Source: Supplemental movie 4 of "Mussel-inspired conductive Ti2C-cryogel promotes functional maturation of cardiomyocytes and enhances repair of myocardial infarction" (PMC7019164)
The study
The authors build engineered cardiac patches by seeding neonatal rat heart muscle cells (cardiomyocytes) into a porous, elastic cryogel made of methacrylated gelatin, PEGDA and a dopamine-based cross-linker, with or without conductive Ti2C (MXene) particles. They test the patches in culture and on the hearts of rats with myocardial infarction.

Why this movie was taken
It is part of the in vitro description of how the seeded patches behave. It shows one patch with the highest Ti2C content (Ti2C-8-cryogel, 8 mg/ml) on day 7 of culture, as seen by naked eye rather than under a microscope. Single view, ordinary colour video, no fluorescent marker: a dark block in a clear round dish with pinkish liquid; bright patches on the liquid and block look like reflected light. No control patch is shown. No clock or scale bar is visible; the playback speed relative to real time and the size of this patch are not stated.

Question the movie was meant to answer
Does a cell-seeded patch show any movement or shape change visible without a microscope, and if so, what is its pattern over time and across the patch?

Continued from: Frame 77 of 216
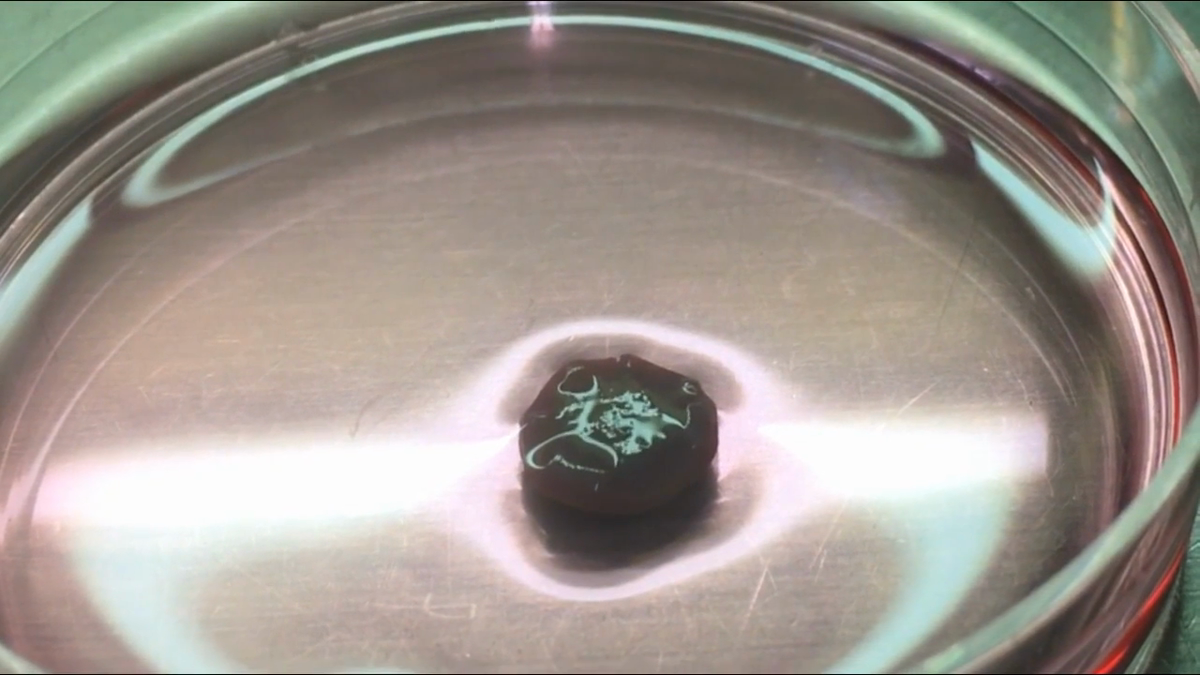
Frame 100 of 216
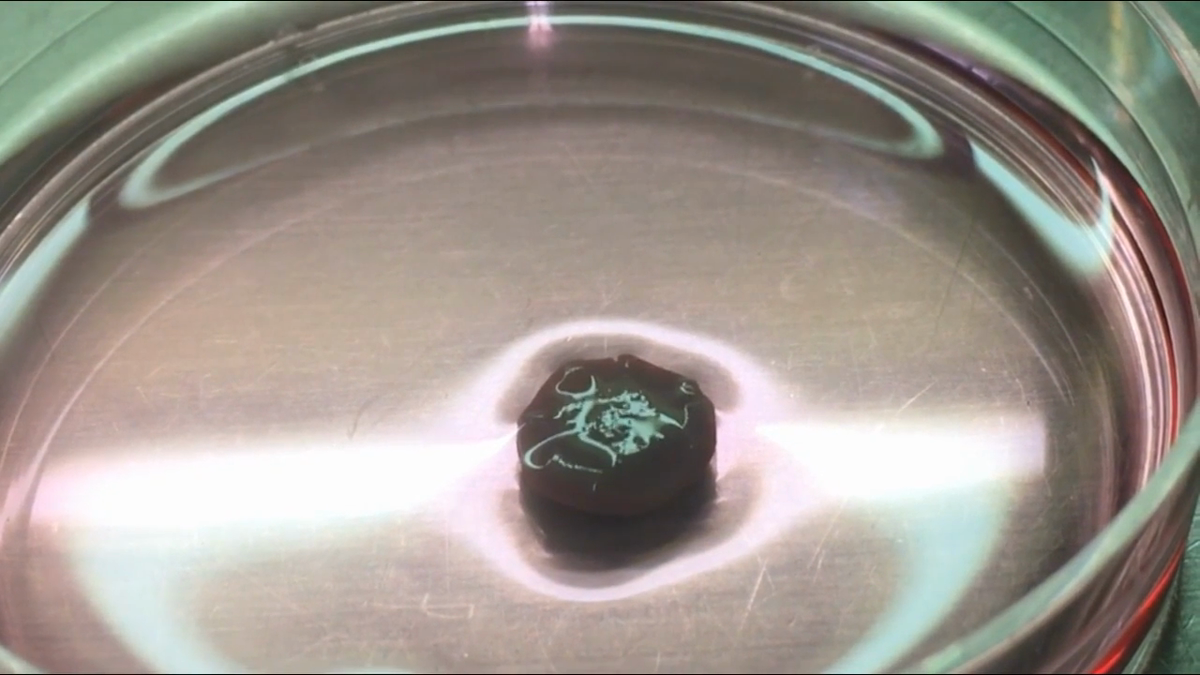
The patch beats twice more on the same spacing, so its cardiomyocytes are still contracting regularly. The front reflection is a separate arch near frames 81 to 84, joined to the streak near 86 to 90, arched again near 92 to 96 and joined from frame 98 to frame 100. The central glare opens around its dark gap with each arch and fills between them. Any slow sideways shift of the block is shared by the dish.

The intervals remain about 11 to 12 frames, with no pause and no missed cycle. Such steadiness would suit one pacing group driving the rest, with each excitation releasing calcium, engaging sarcomeres and ending as calcium is pumped away. Both regions moving in the same cycle argues against separate groups firing on independent rhythms, although cells deep in the block are hidden. The outline does not visibly shorten, so the motion remains a small bend or tilt of the top.

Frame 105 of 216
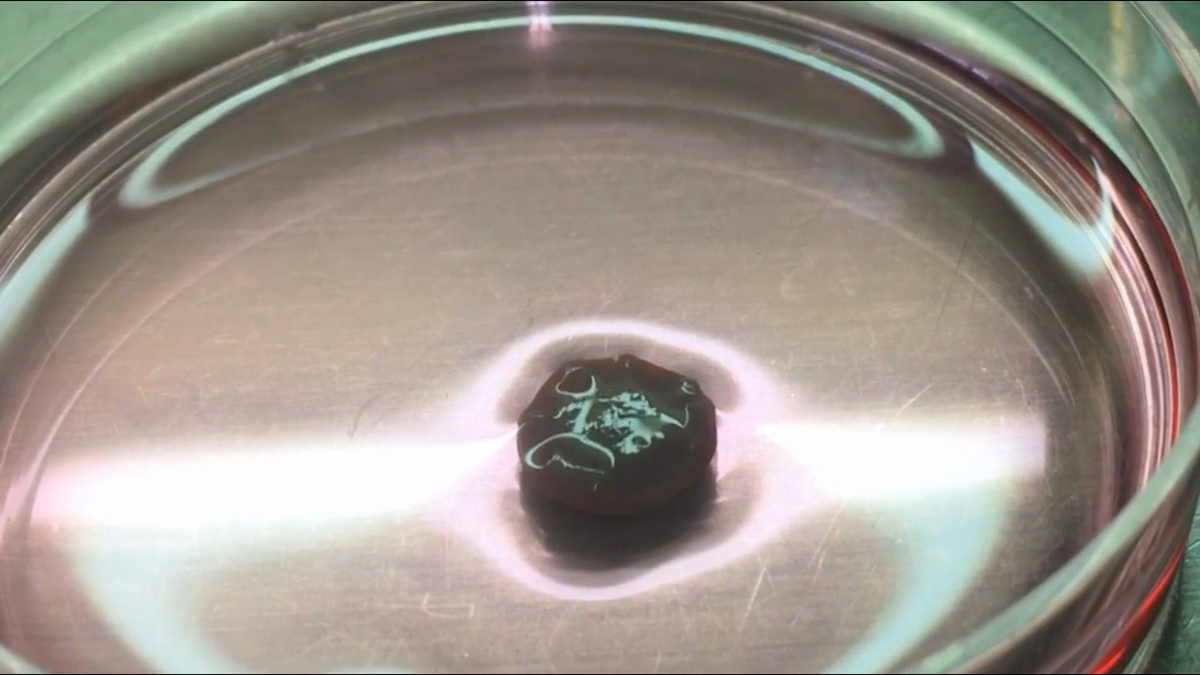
The patch's front and centre deform together into the arched shape, the next flex on the rhythm already set. The joined shape lasts to about frame 102. By frames 103 to 105 the front reflection has moved off the streak into a fuller, separate arch, while the central glare opens around a dark gap and its side branches shrink. The patch's outline and the dish reflections show no matching change, so this is a small bend or tilt of the upper face.

This arch follows the one centred near frame 94 by about 11 frames. Near-simultaneous change in both regions would fit cardiomyocytes excited almost together, although one local pull could tilt the whole wet face. The arched and joined shapes are each entered within a few frames, so speed supports neither as the contracted one. Calcium imaging alongside the motion would decide it.

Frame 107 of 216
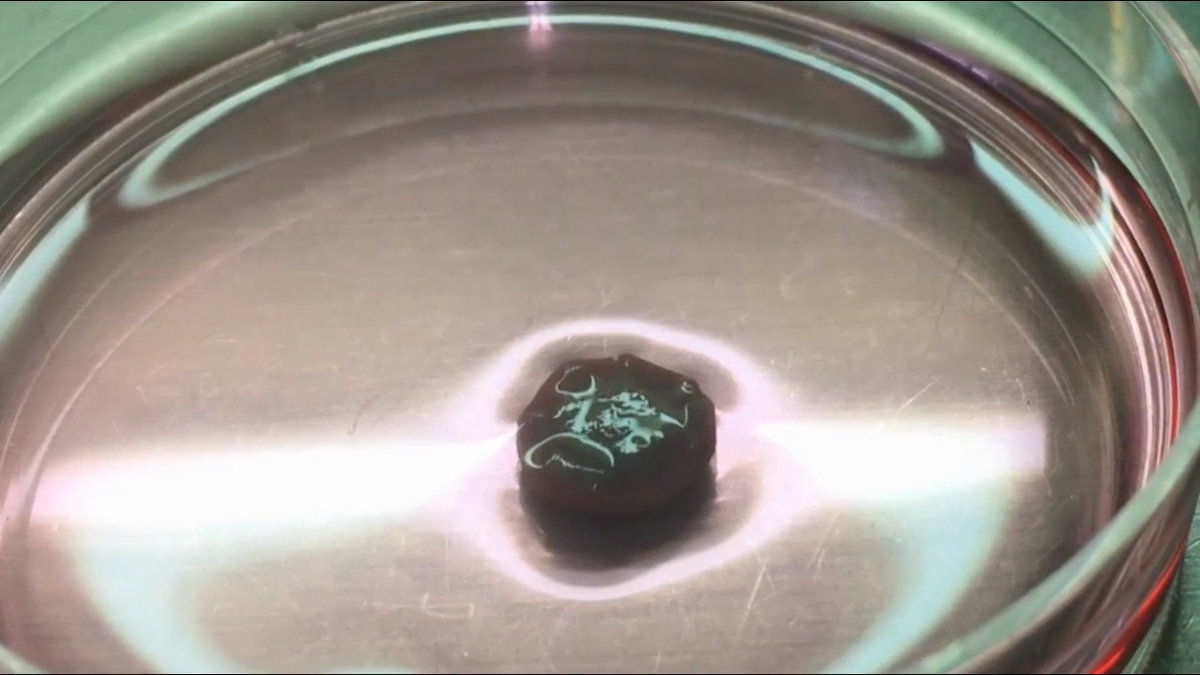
The patch holds the arched shape it had reached by frame 105, so its muscle shows neither a new pull nor a clear recoil. At frame 107 the front reflection is still a full, separate arch. The central glare is only slightly rearranged, while the block's outline and the liquid around its base stay put. Frame 106 loses fine detail across the whole view through compression, so its blurred patch is not a twitch. The arch is still there once detail returns, which makes the frame-105 deformation less likely to be a one-frame artefact.

If playback is near real time, two frames last under a tenth of a second. Cardiomyocytes could still be holding tension, because calcium removal and cross-bridge detachment outlast the rise in force, but a gel that had just sprung back to rest would look just as still. The hold therefore does not settle which shape is contracted.

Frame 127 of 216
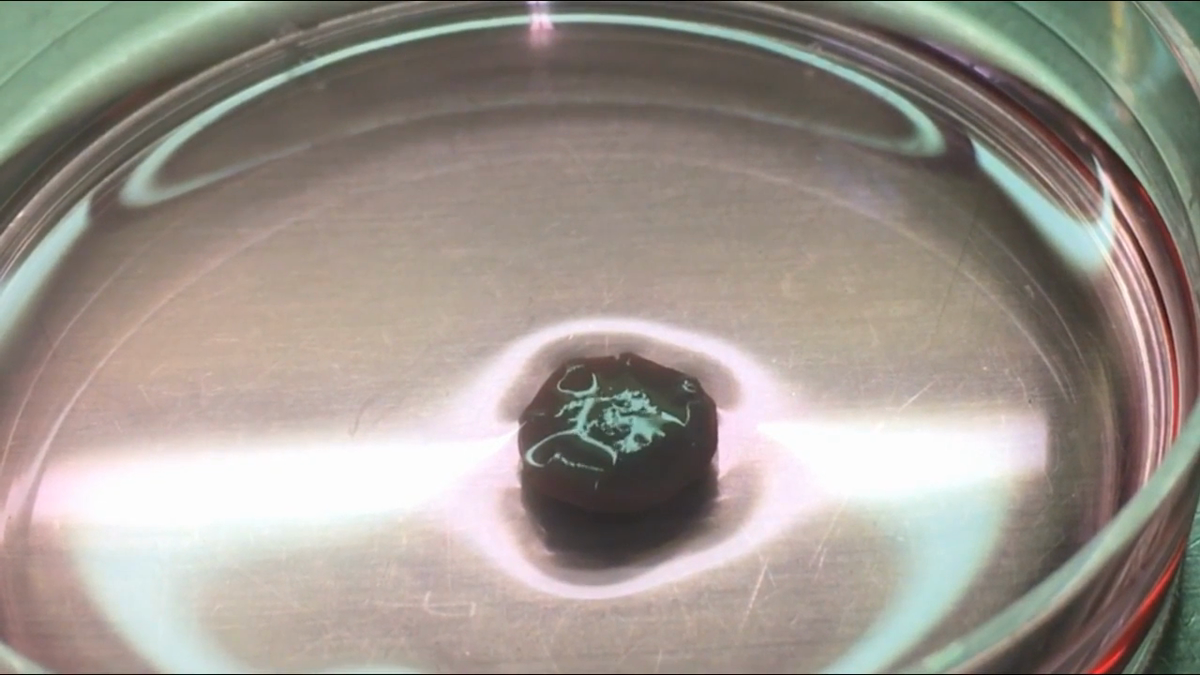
The patch swings back from the arched shape, flexes once more somewhat weakly, recoils and begins the next flex, so the beat continues. By frame 108 the rim of the front reflection has rejoined the streak, and it stays there to about frame 113. It forms an arch again around frames 115 to 118, is back against the streak from about 121 to 125 and is moving forward again at frame 127. The central glare follows the same course. The block's outline barely alters.

The flex at frames 115 to 118 comes on time, about 11 frames after the last, but its swing looks about a fifth smaller. Fewer recruited cells could reduce it; so could the coarse refresh of the picture, which catches some peaks better than others. The timing has stayed at 11 to 12 frames for many cycles, which favours regular excitation. Which shape is contracted is still open, since arch and joined phases last about equally long.

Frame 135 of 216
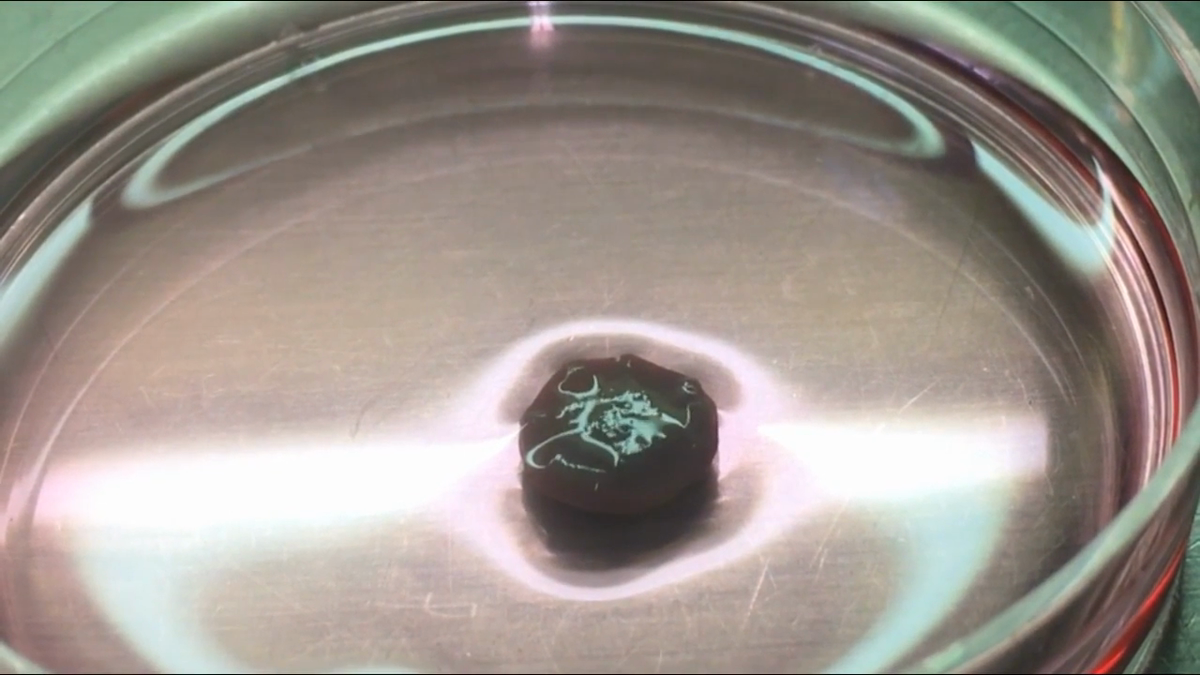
The patch's upper face flexes and recovers within eight frames, one more cycle of a steady beat. By frame 128 the front reflection has rounded into a separate arch and the central glare has broken up. Both hold through about frame 131, then reverse, with the rim back against the streak by frame 133 and the glare full through frame 135. The outline barely changes.

The arch has now appeared at even intervals since the first frame, about 11 to 12 frames apart, or a little over two per second if playback is near real time at 25 to 30 frames per second. That is close to the 129 beats per minute reported for cultured neonatal rat cardiomyocytes (PMC3440323). Front and centre changing together suggests coupled cells, but one local pull tilting the wet face could look similar. Rocking of all the liquid is unlikely, because reflections near the dish rim show no such rhythm.

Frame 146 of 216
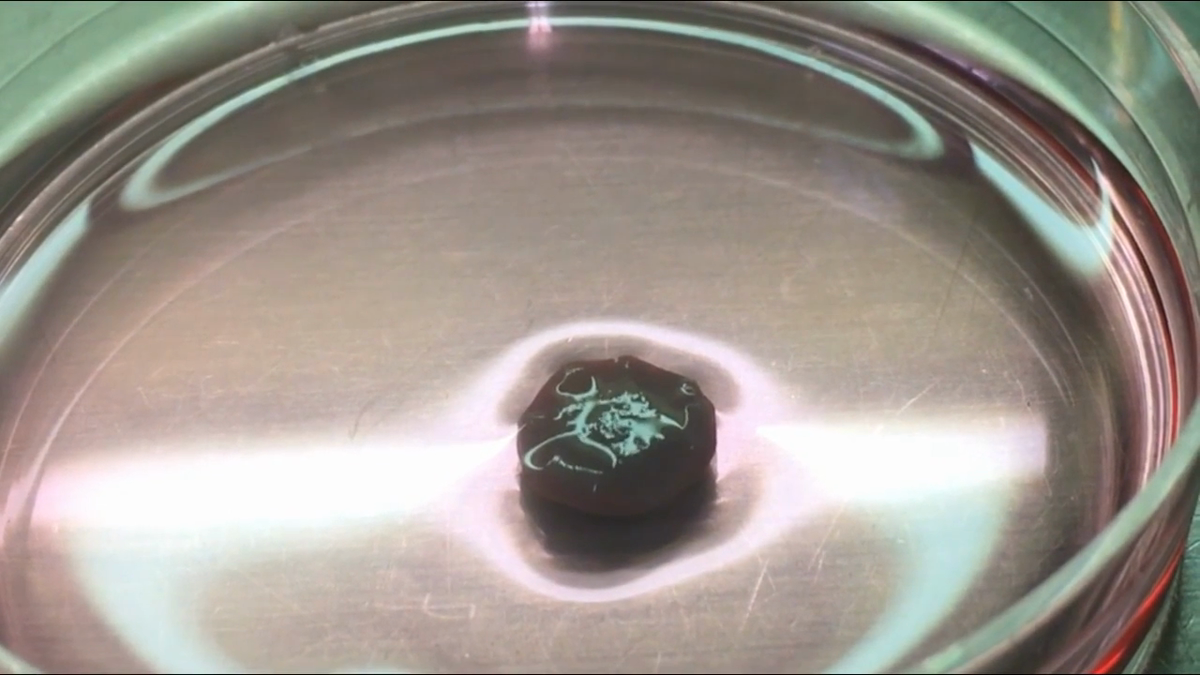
The patch flexes again on time and is fully back in the joined shape by frame 146, one more complete beat. The rim of the front reflection lies against the streak through frame 137. By frames 138 to 142 it has moved forward into a full arch and the central glare has broken up. From frame 143 the rim goes back, and by frames 145 to 146 it is as far back as it was at frame 135, with the glare refilled.

This arch follows the last by about 11 frames. Spontaneously firing cardiomyocytes could produce such spacing, each calcium rise bending the pore walls before pumping and elastic recoil reverse it. Front and centre return together, so there is no sign here of one region relaxing late. Both edges of the block shift a hair the same way, so this is not shortening of the whole block, and a local pull tilting the face remains possible.

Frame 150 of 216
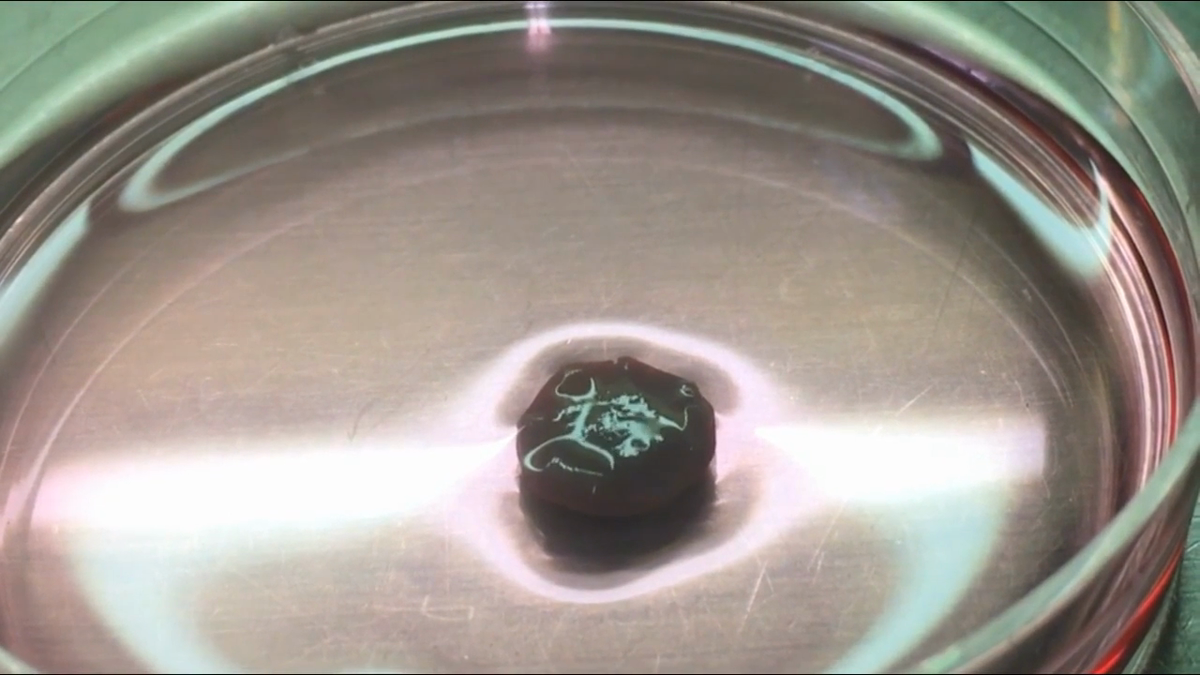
The patch's upper face enters its next flex, leaving the joined shape for the arch. The rim of the front reflection is still back against the streak at frame 147. From frame 148 it moves forward, and by frame 150 it stands as a separate arch, with the dark gap in the central glare clear again. The block's outline and the liquid around its base hold steady to the eye.

The last arch was centred near frame 140, so this one is again about 11 frames later and needs no slow or uneven relaxation to explain it. The regular return suggests that the same pacing group keeps capturing the cells that move this surface. Whether these frames show the pull itself or the recoil after it cannot be read from reflections alone.

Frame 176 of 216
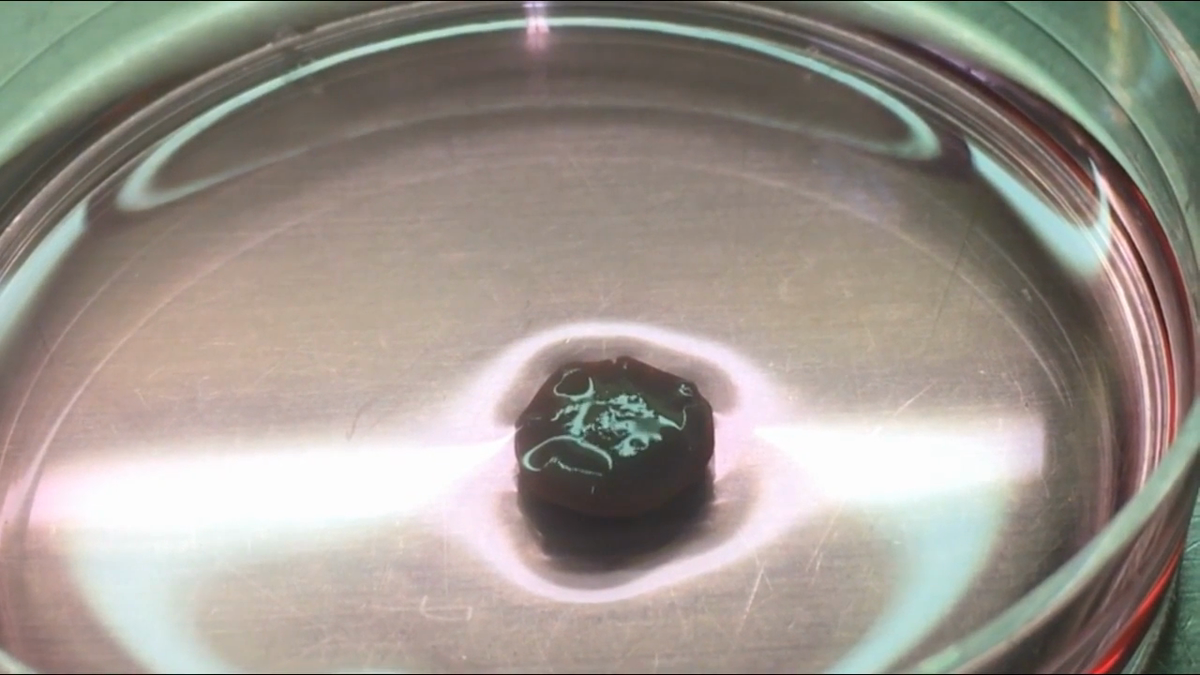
The patch goes on beating without a pause, its upper face completing about two more cycles. The arch present at frame 150 lasts to about 153 and gives way to the joined shape near frames 155 to 159. The arch returns near 161 to 165, the rim is back against the streak near 167 to 171, and the arch stands again from 173 to frame 176 with the central glare broken up.

The arches are centred near frames 152, 163 and 175, so the spacing is still 11 to 12 frames and the individual intervals look even. Repeated spontaneous excitation, with calcium removal and gel recoil between pulls, explains this better than drainage or a disturbed dish. Front and centre again change together, suggesting coupled cells or one pull tilting the face. Both edges of the block sway slightly the same way, by a fraction of a percent of its width, so whole-patch shortening is still not shown.

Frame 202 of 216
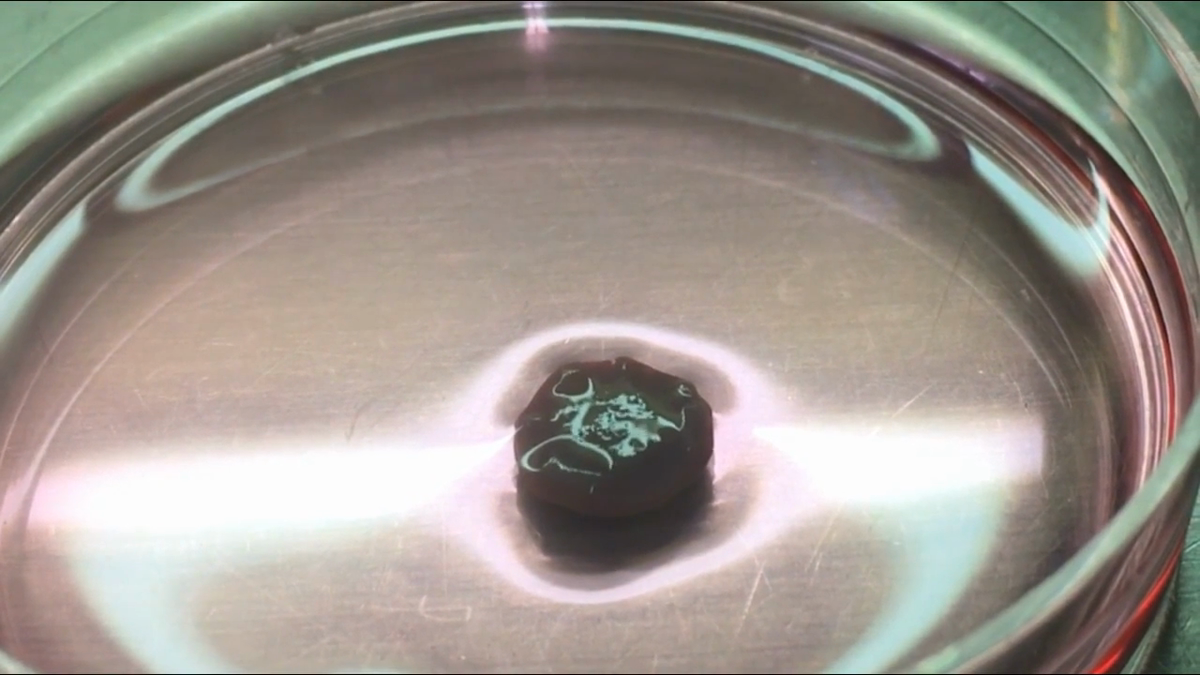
The patch completes two further beats on schedule, so the rhythm of its cardiomyocytes holds. The arch at frame 176 gives way to the joined shape near frames 178 to 182. A full arch stands near 184 to 188, the rim is back against the streak near 190 to 194, and another full arch stands near 196 to 201, clear at frame 198. At frame 202 the rim is starting back.

The arches are centred near frames 186 and 198, again 11 to 12 frames apart, with a swing as large as before. No beat is late, weak or missing in this stretch, which argues against a failing pacemaker or blocked conduction at the visible surface.

The motion remains a small bend or tilt of the upper face. The front edge of the liquid collar around the patch probably shifts with each beat too, as it would if the block rocks or bulges and drags liquid with it, but the outline does not measurably shorten.

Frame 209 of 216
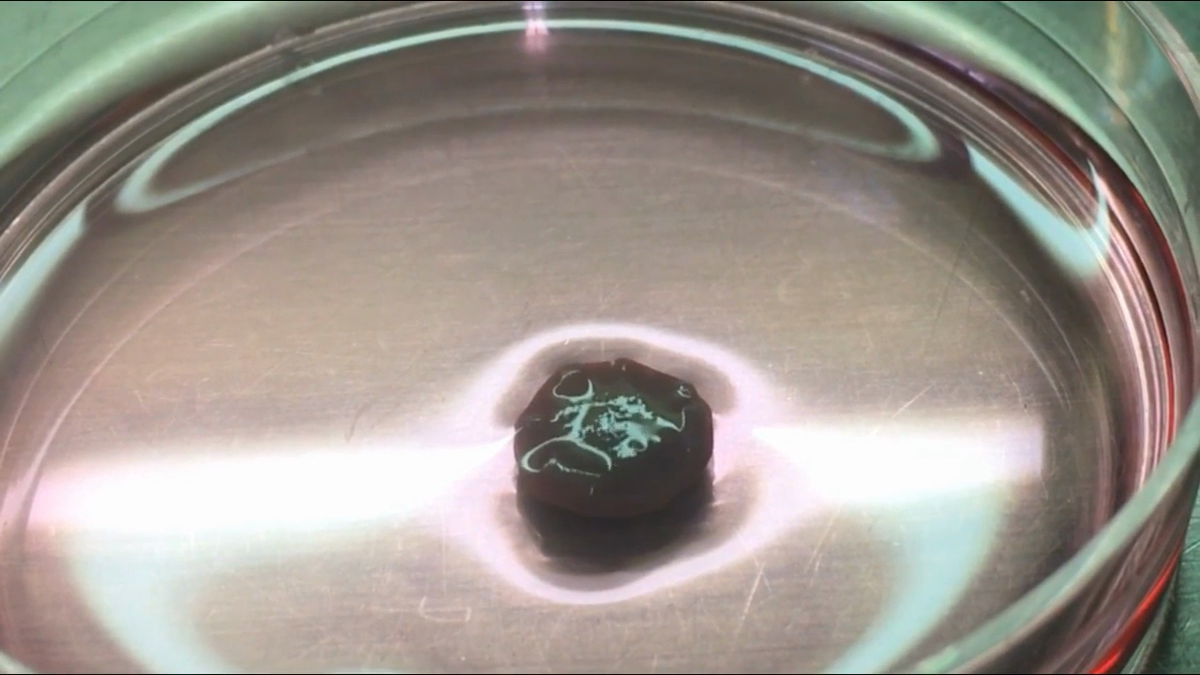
The patch's upper face swings through the joined shape and back to the arch, one more turn of the beat. At frame 202 the rim of the front reflection is on its way back. It lies against the streak at frames 203 to 206, with the central glare filled, and by frames 208 to 209 it has moved forward again into a separate arch with the dark gap reopened.

This arch comes about 11 frames after the one near frame 198, so the muscle ends this interval mid-cycle and not settled at rest. The same steady spacing since frame 1 is what coupled, spontaneously firing cardiomyocytes would give. The dish also jogs slightly here as the camera moves, but the reflections shift relative to it. A cell-free patch filmed the same way would be needed to rule out any passive movement of liquid.

